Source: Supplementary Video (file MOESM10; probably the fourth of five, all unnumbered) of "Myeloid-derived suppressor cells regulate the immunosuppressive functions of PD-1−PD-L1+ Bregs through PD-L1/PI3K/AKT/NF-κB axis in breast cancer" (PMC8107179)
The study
The authors coculture mouse B cells with myeloid-derived suppressor cells (MDSCs) from 4T1 mammary tumour-bearing BALB/C mice, and ask whether PD-1 and PD-L1 play a part in how MDSCs affect B cells.

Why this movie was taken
It belongs to a live-imaging set with five coculture groups, involving PD-1 siRNA in MDSCs, PD-L1 siRNA in B cells, and controls including negative-control siRNA. The file carries no group label, so which treatment is shown is unknown. B cells from normal mouse spleen are labelled with CFSE (green); MDSCs, purified from spleen with Gr-1 beads, are not described as labelled. Cells are stimulated with LPS and anti-CD40 in a glass-bottom dish. Single panel: green fluorescence over transmitted light. The methods give 24 h of recording and ×20 magnification for analysis; no clock or scale bar is visible in the first and last frames, and the frame interval is not given.

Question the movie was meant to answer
Do B cells and MDSCs touch each other in this coculture, and how often?

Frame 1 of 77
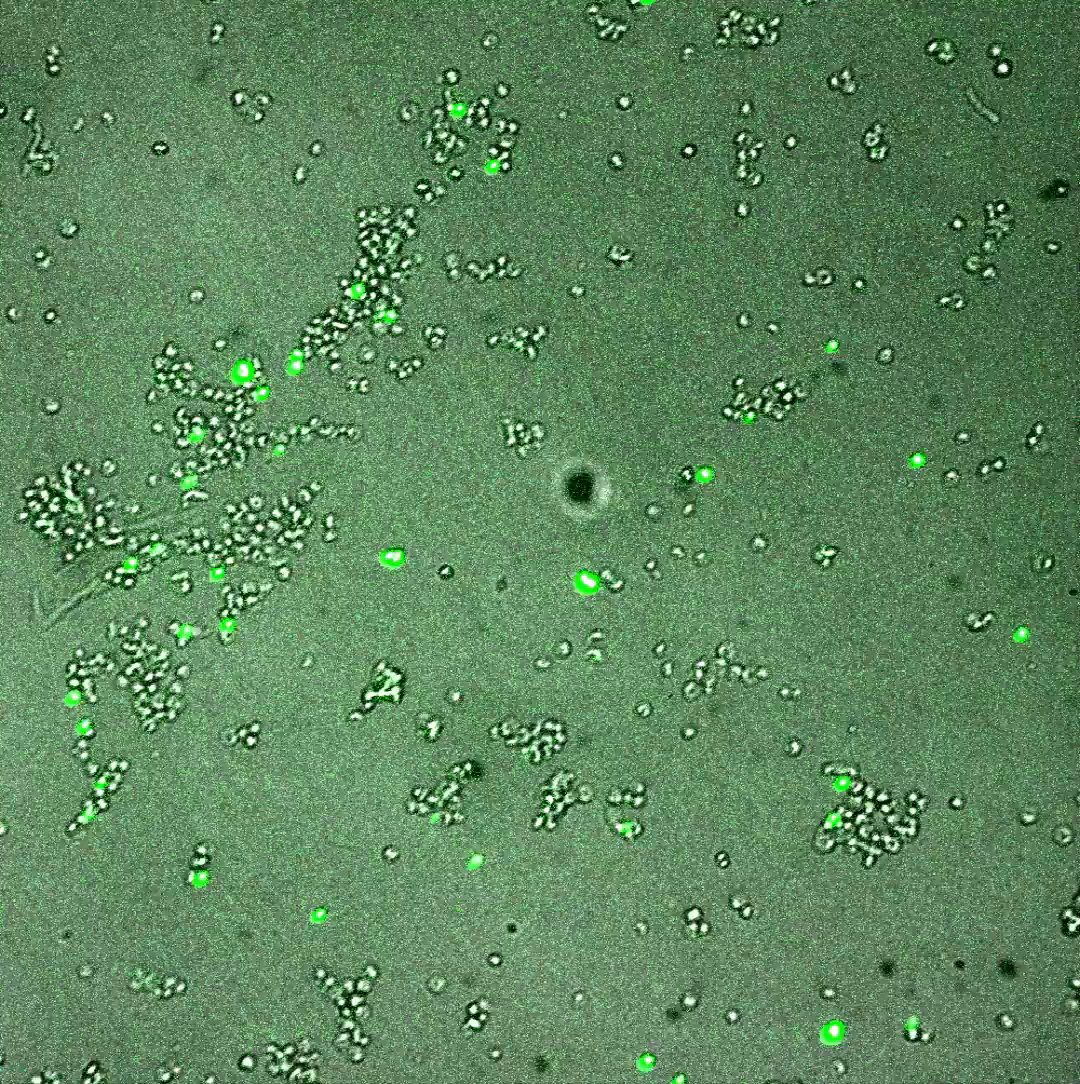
This coculture brings two immune cell types close enough to signal through their membranes. CFSE, a dye that binds intracellular proteins and is halved at each division, marks the splenic B cells. The unlabelled cells are presumably mostly MDSCs, immature myeloid cells that expand in tumour-bearing mice and are known to restrain lymphocytes, though a poorly stained B cell would look the same. LPS acts through TLR4 and anti-CD40 mimics T-cell help, so together they push B cells toward growth and division. PD-1 on one cell can engage PD-L1 on another only where their membranes meet. The siRNA groups therefore test whether this pair shapes contact, but the treatment here is unknown.

At the start, the unlabelled cells already lie in loose clusters and chains, with others single, so some aggregation came before recording, through adhesion or simply settling together. The few dozen CFSE-positive cells are far outnumbered; many sit within or at the edges of clusters, while others stand alone. A few are much brighter and look larger, perhaps heavily loaded or activated cells, doublets or dying cells, with glare exaggerating their size. One frame shows adjacency, not binding: lasting contact would require pairs to stay together or move together.

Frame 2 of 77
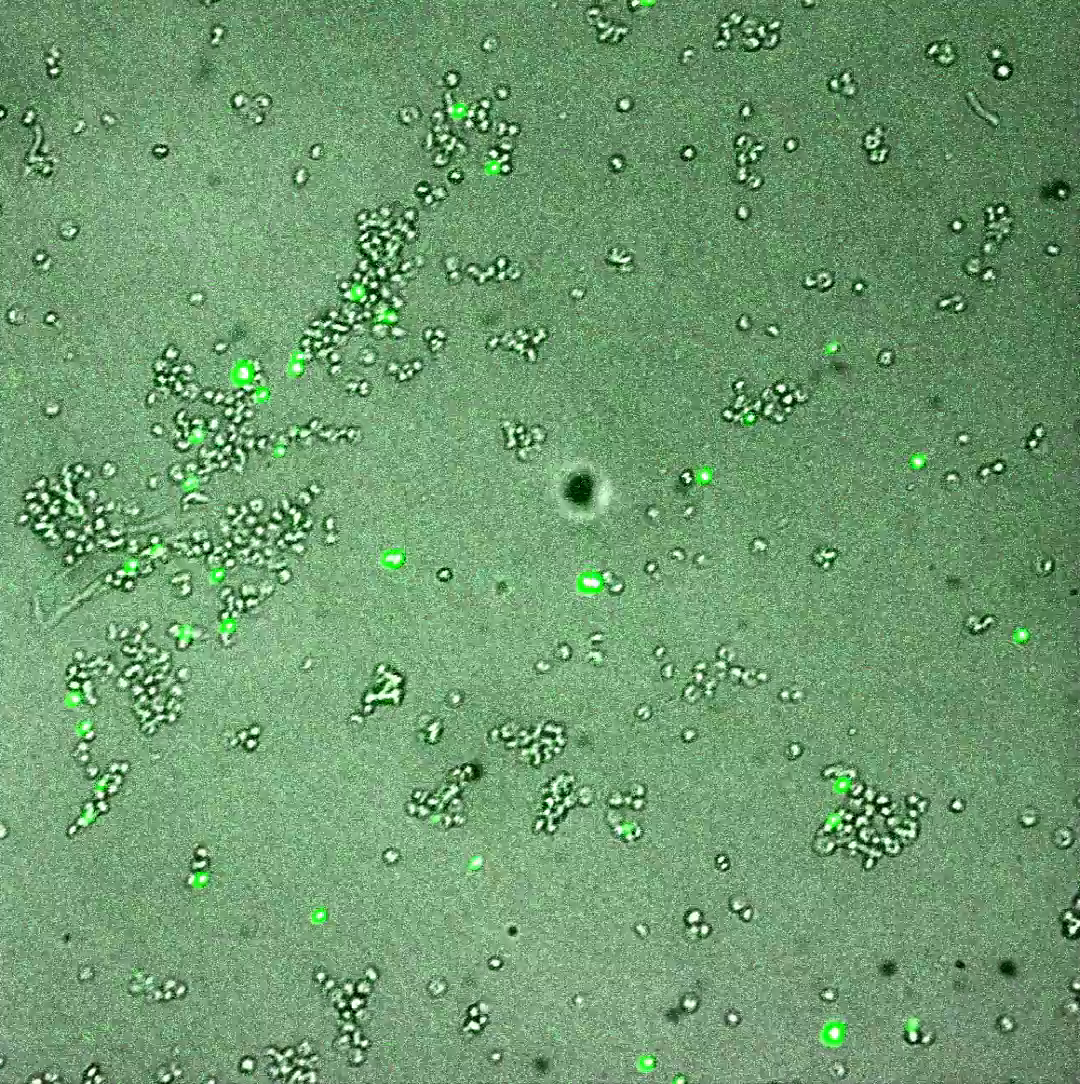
The two populations hold their arrangement over this interval: the CFSE-labelled B cells keep the same unlabelled neighbours, in clusters or as isolated cells, and I see no clear new contact, separation or division. Isolated and clustered unlabelled cells all shift together by the same fraction of a cell width, as the dish or stage would carry them, so staying together through this shift is no evidence of adhesion. One very bright B cell, apart from the clusters and beside two unlabelled cells, does change: its oblique bright core swings by about 20 degrees toward level while its neighbours stay put. It may be rocking in place, reshaping, or be two labelled cells pressed together.

If the 77 frames span the full 24 h, one step would be nearly 20 minutes, enough for a crawling leukocyte to travel several cell lengths. The near-stillness would then mean settled, poorly motile cells, though a shorter interval would explain it equally well. A glass-bottom dish does not by itself prevent movement, since in other recordings of this set both cell types travel and change neighbours. CFSE dilution would not be expected yet, since stimulated B cells usually need a day or more before first dividing.

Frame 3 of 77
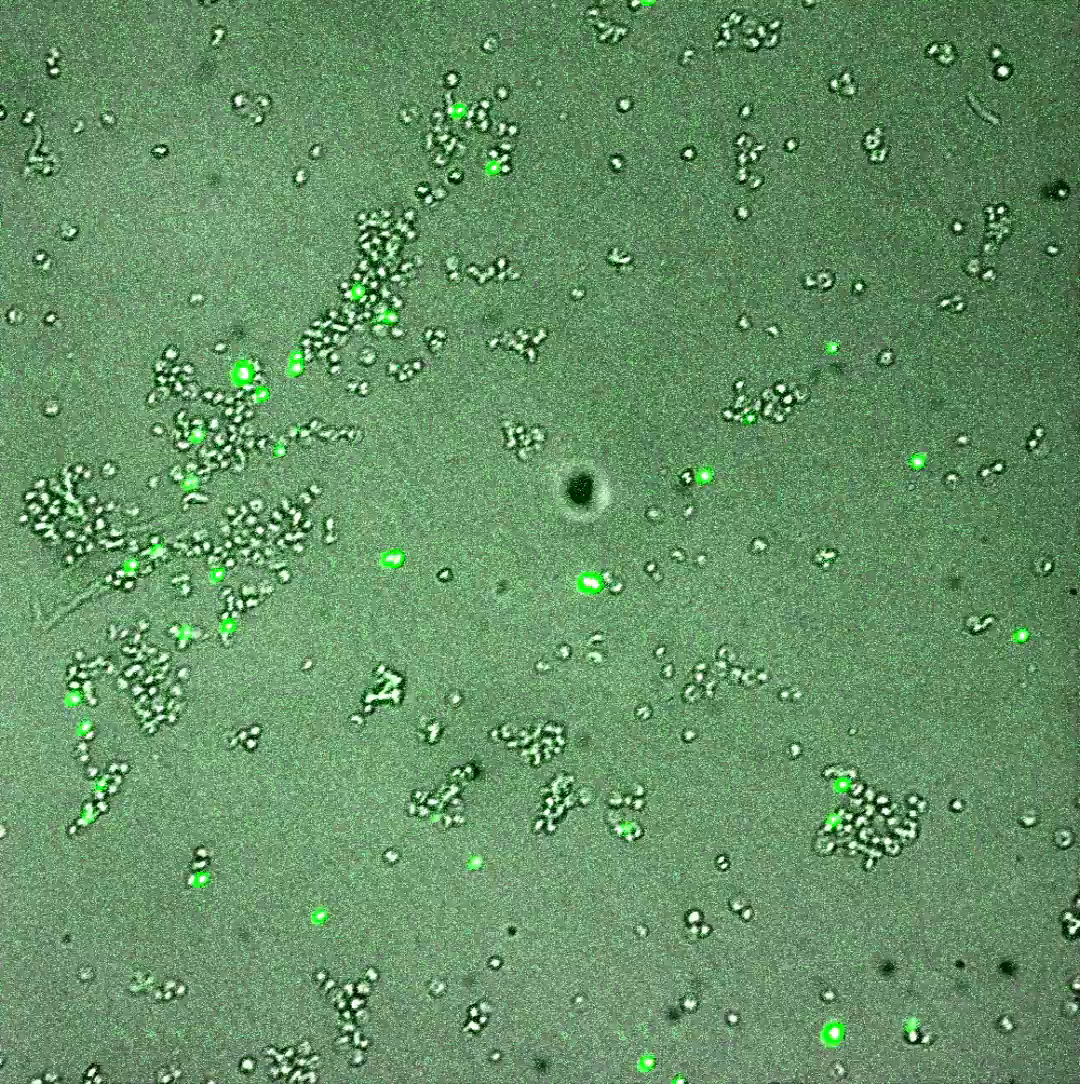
The coculture stays put for another interval: CFSE-labelled B cells keep their unlabelled neighbours, with no clear joining, separation or division. B cells standing alone are just as still as those in clusters, so the persistence of contacts does not yet show that adhesion holds them. Cells resting side by side without crawling would look the same, and PD-1/PD-L1 engagement cannot be inferred from it.

At the tip of one unlabelled chain, two CFSE-positive cells lie against each other, slightly easier to tell apart than before. Both were already present, so this is not a division caught in progress; the clearer outline is within focus and image noise. They may be two B cells in contact. In other cultures, LPS and CD40 stimulation promote B-cell clumping through LFA-1 and ICAM-1, so some contacts here may be B cell to B cell rather than B cell to MDSC.

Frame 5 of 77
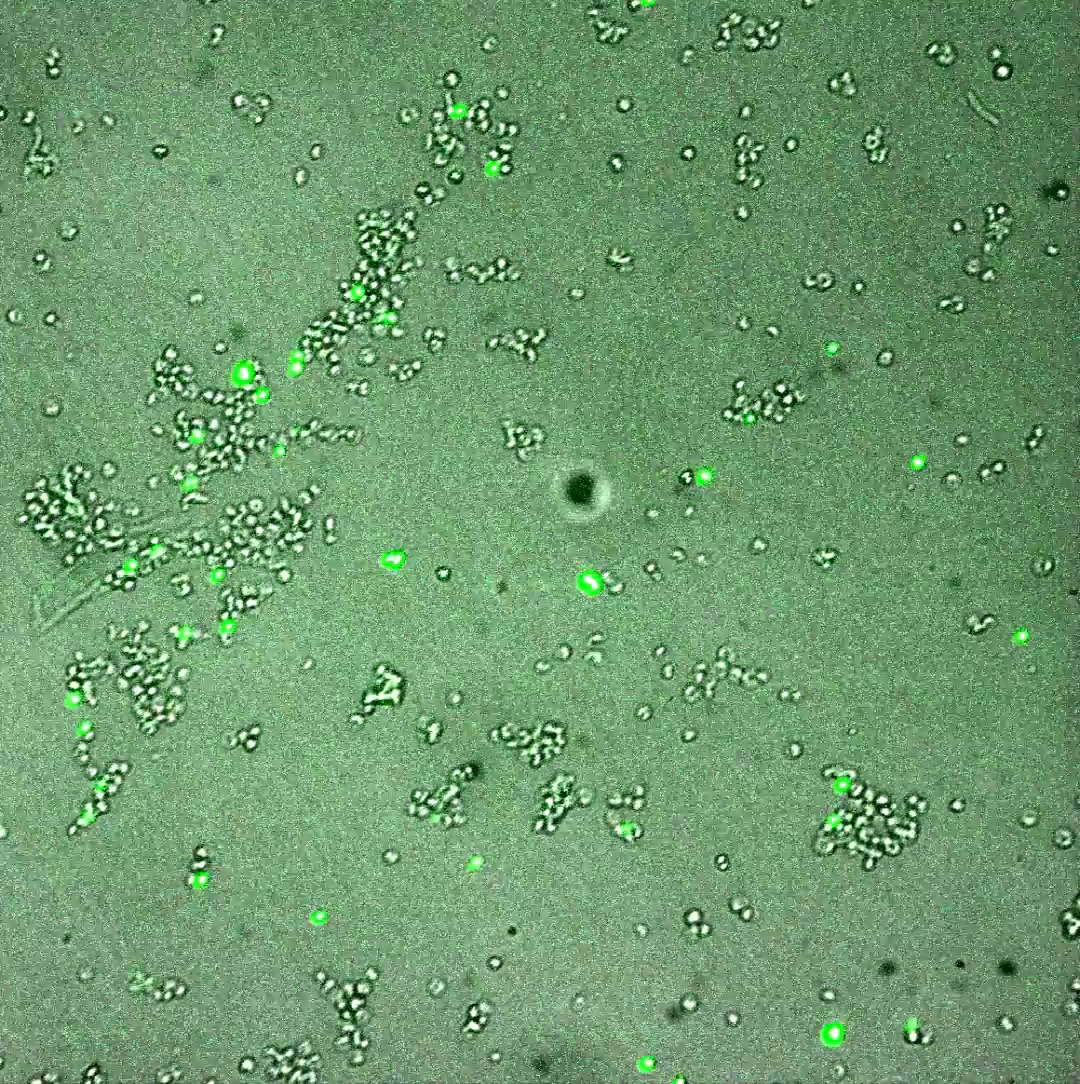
The very bright CFSE-labelled B cell that stands apart from the clusters changes shape or turns in place without leaving its two unlabelled neighbours. Its long, brilliant core tilts by about 25 degrees more and its outline is rounder, while the cells beside it keep their positions. The core was also oblique at the start and had swung toward level before this, so the cell is rocking back rather than turning steadily one way. A tight pair of labelled cells rolling against each other, or one loosely held cell, would do this; actomyosin reshaping the cortex of a living B cell could too. The signal is saturated, so the outline cannot separate these, and a dying cell can also change shape. The contact survives the movement, but the B cell hardly travels, so its neighbours are never really pulled.

Elsewhere the coculture holds still: the B cell paired with a single unlabelled cell remains next to it, the clusters keep their members, and I see no clear new contact, separation or division. So far contact reflects where cells settled more than active searching.

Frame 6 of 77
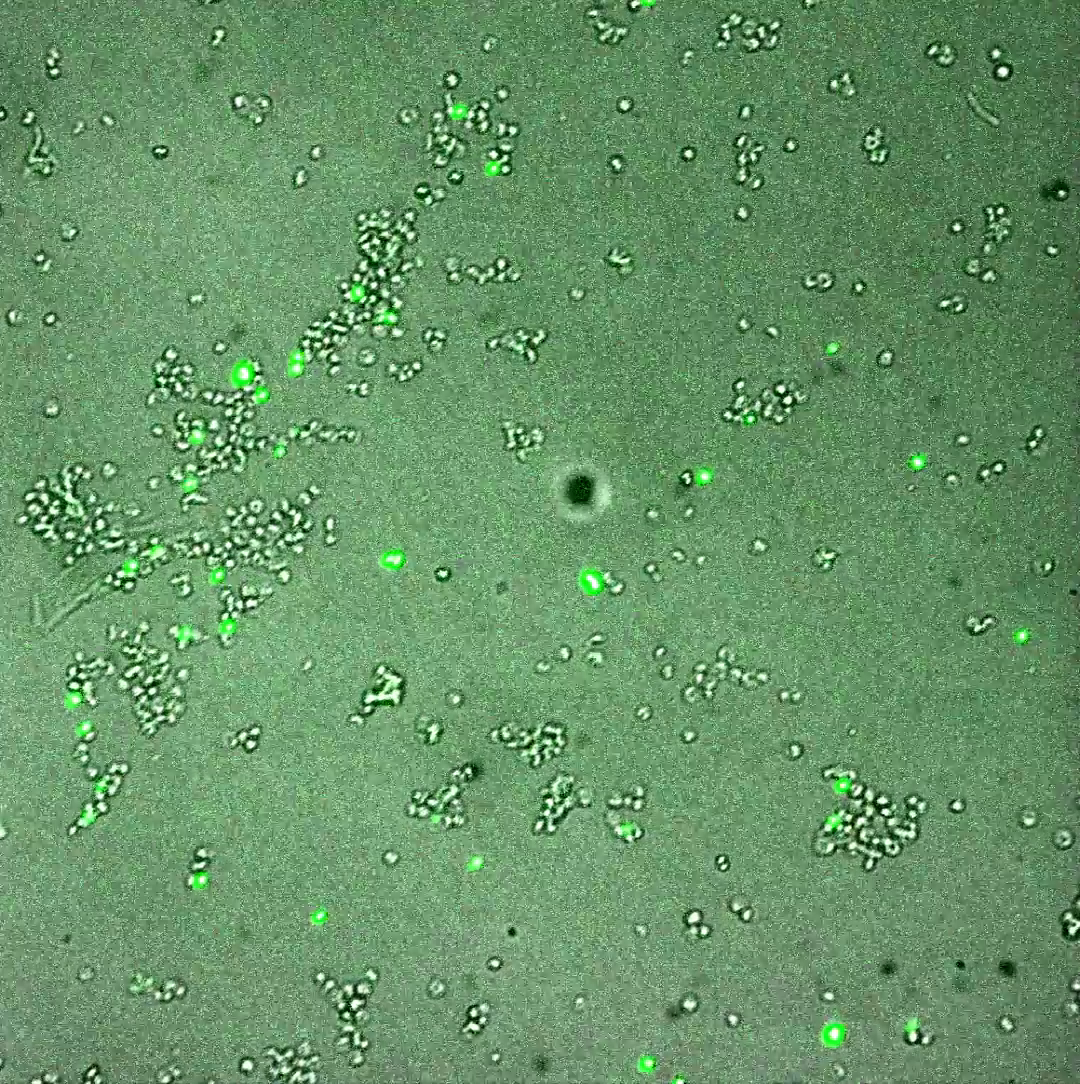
The coculture remains settled. CFSE-labelled B cells keep their unlabelled neighbours in the clusters and chains, isolated B cells stay isolated, and I see no clear new contact, separation or division. The two touching labelled cells at the tip of the chain also stay together, so that B-cell pair is at least stable, although unattached cells resting on glass would persist just as well.

The very bright B cell beside two unlabelled cells goes on turning the same way: its core tilts by roughly another 10 degrees, past its starting angle, with its unlabelled neighbours still beside it. The new orientation has therefore not simply flickered back. The cell may be slowly remodelling its cortex or rolling in place, but neither movement tests how firmly the neighbours are held. Up to now the B cells show little searching for partners, so contact frequency still mostly reflects the starting arrangement and says nothing specific about PD-1 or PD-L1.

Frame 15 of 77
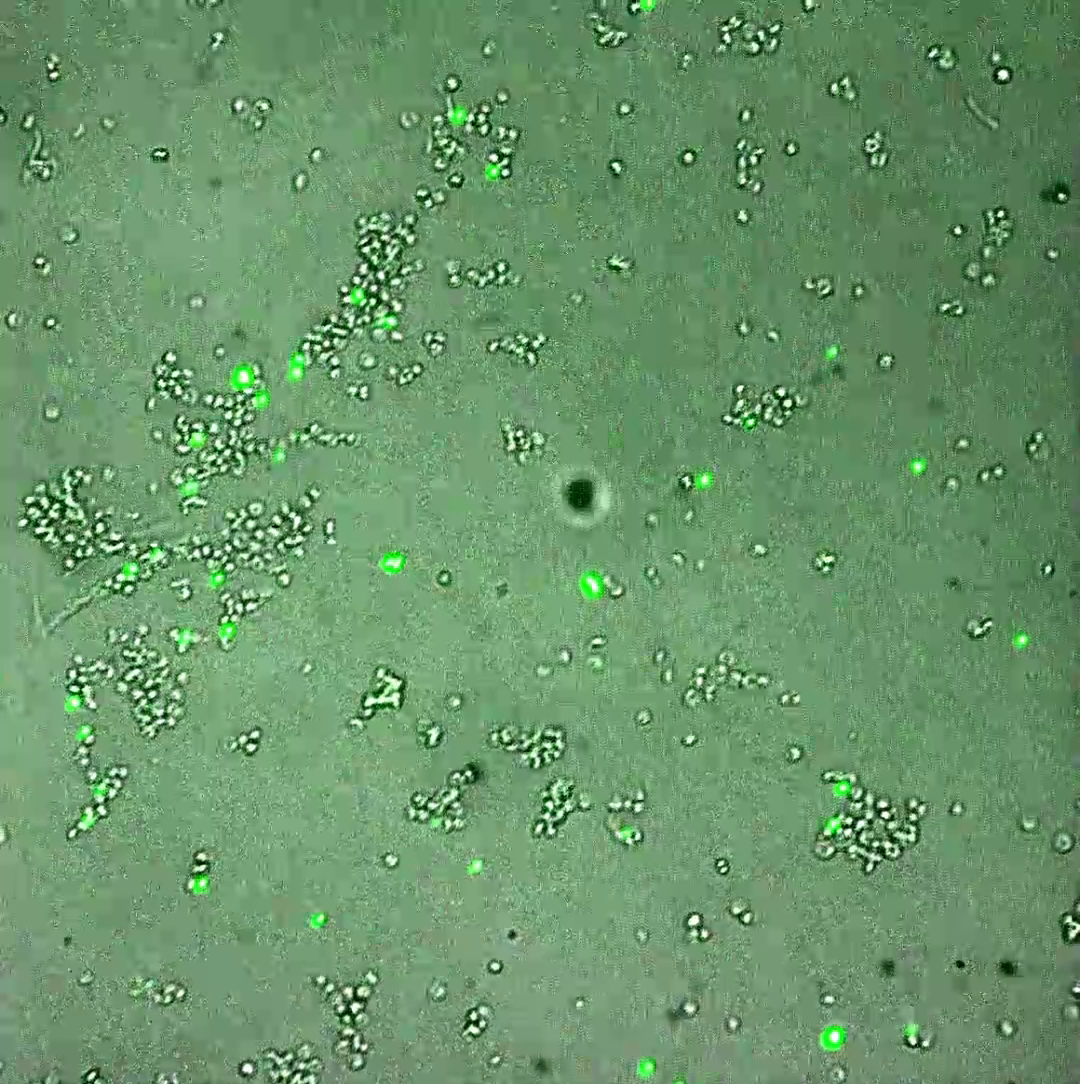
The coculture remains largely static over a longer stretch. Nine frames would be nearly three hours if the movie spans 24 h, ample time for a crawling leukocyte to leave its neighbours. Yet CFSE-labelled B cells inside clusters keep their partners and the isolated ones gain none, which strengthens the case for poor motility, though the true interval is still unknown. Labelled and unlabelled cells shift together by a small, similar amount, which is dish drift rather than migration.

The very bright B cell beside two unlabelled cells keeps its tilted core, so its turning was a brief episode that has stopped. The labelled pair at the chain tip stays together. The possible exceptions to the stillness are unlabelled. A ring-shaped cell pivots slightly around its single unlabelled neighbour, and a small round cell at the edge of a compact cluster without B cells shifts and fades from view, perhaps lifting out of focus. Both coincide with a loss of image detail, so neither is certain, and neither involves a B cell. I see no clear division. The contacts are long-lived relative to this sampling, but without cells pulling or searching, their persistence cannot reveal PD-1/PD-L1 binding.

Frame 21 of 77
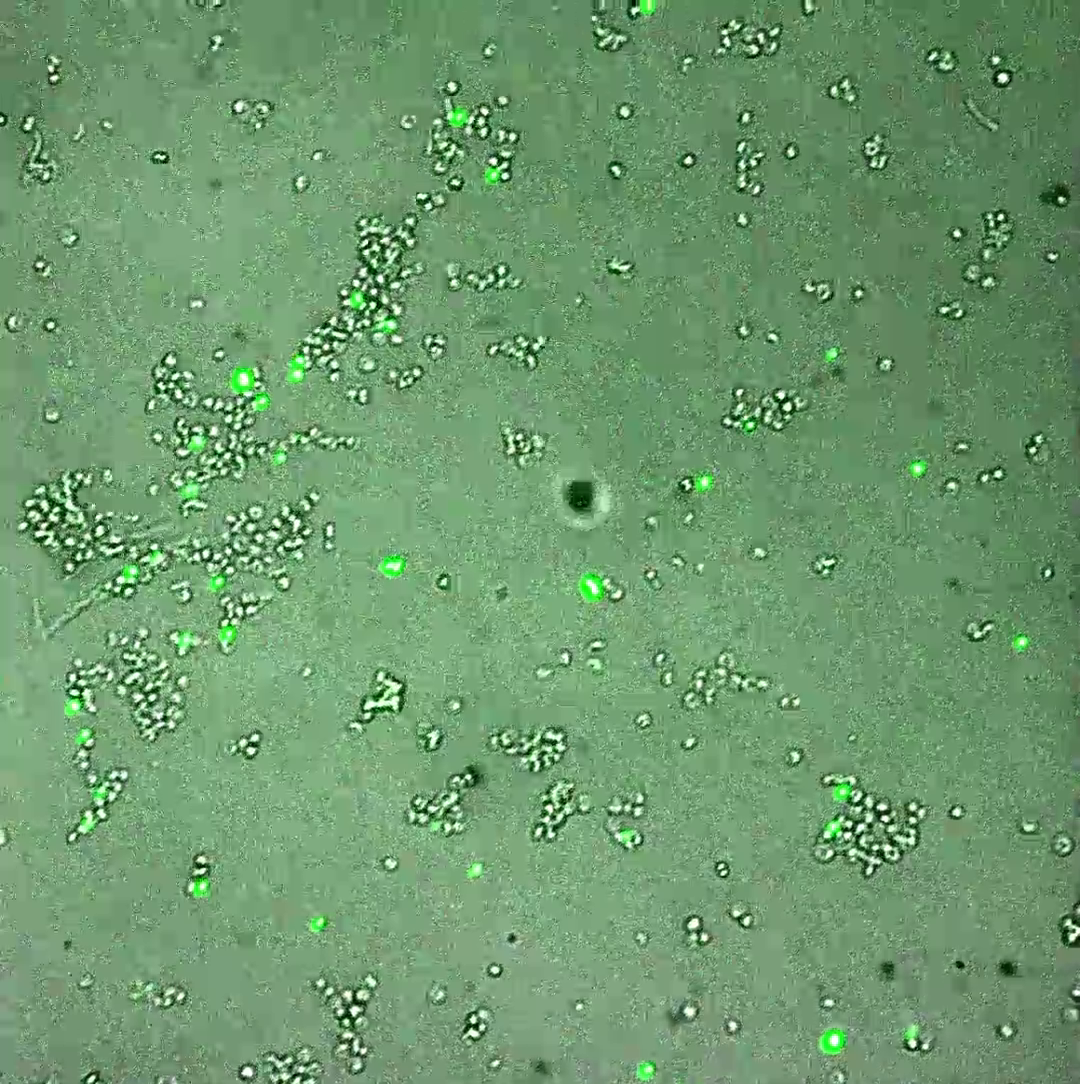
The coculture stays settled, and the clusters neither grow nor loosen. CFSE-labelled B cells keep their unlabelled neighbours, the labelled pair at the chain tip stays together, and the very bright B cell that turned earlier holds its tilted core. Labelled and unlabelled cells, single or clustered, again shift together by a similar small distance, as expected if the dish moves beneath them rather than the cells crawling.

If the movie spans 24 h, about six hours have now passed. In other cultures, CD40 stimulation makes B cells stick to one another and form aggregates (PMC6139340), but no such recruitment is visible here. Activation may still be early, or the cells may be too poorly motile to meet, and a shorter recording would also fit. No B cell clearly divides. Contact number therefore still reflects how cells were first seeded and aggregated; stable neighbours alone cannot show whether PD-1/PD-L1 signalling is active.

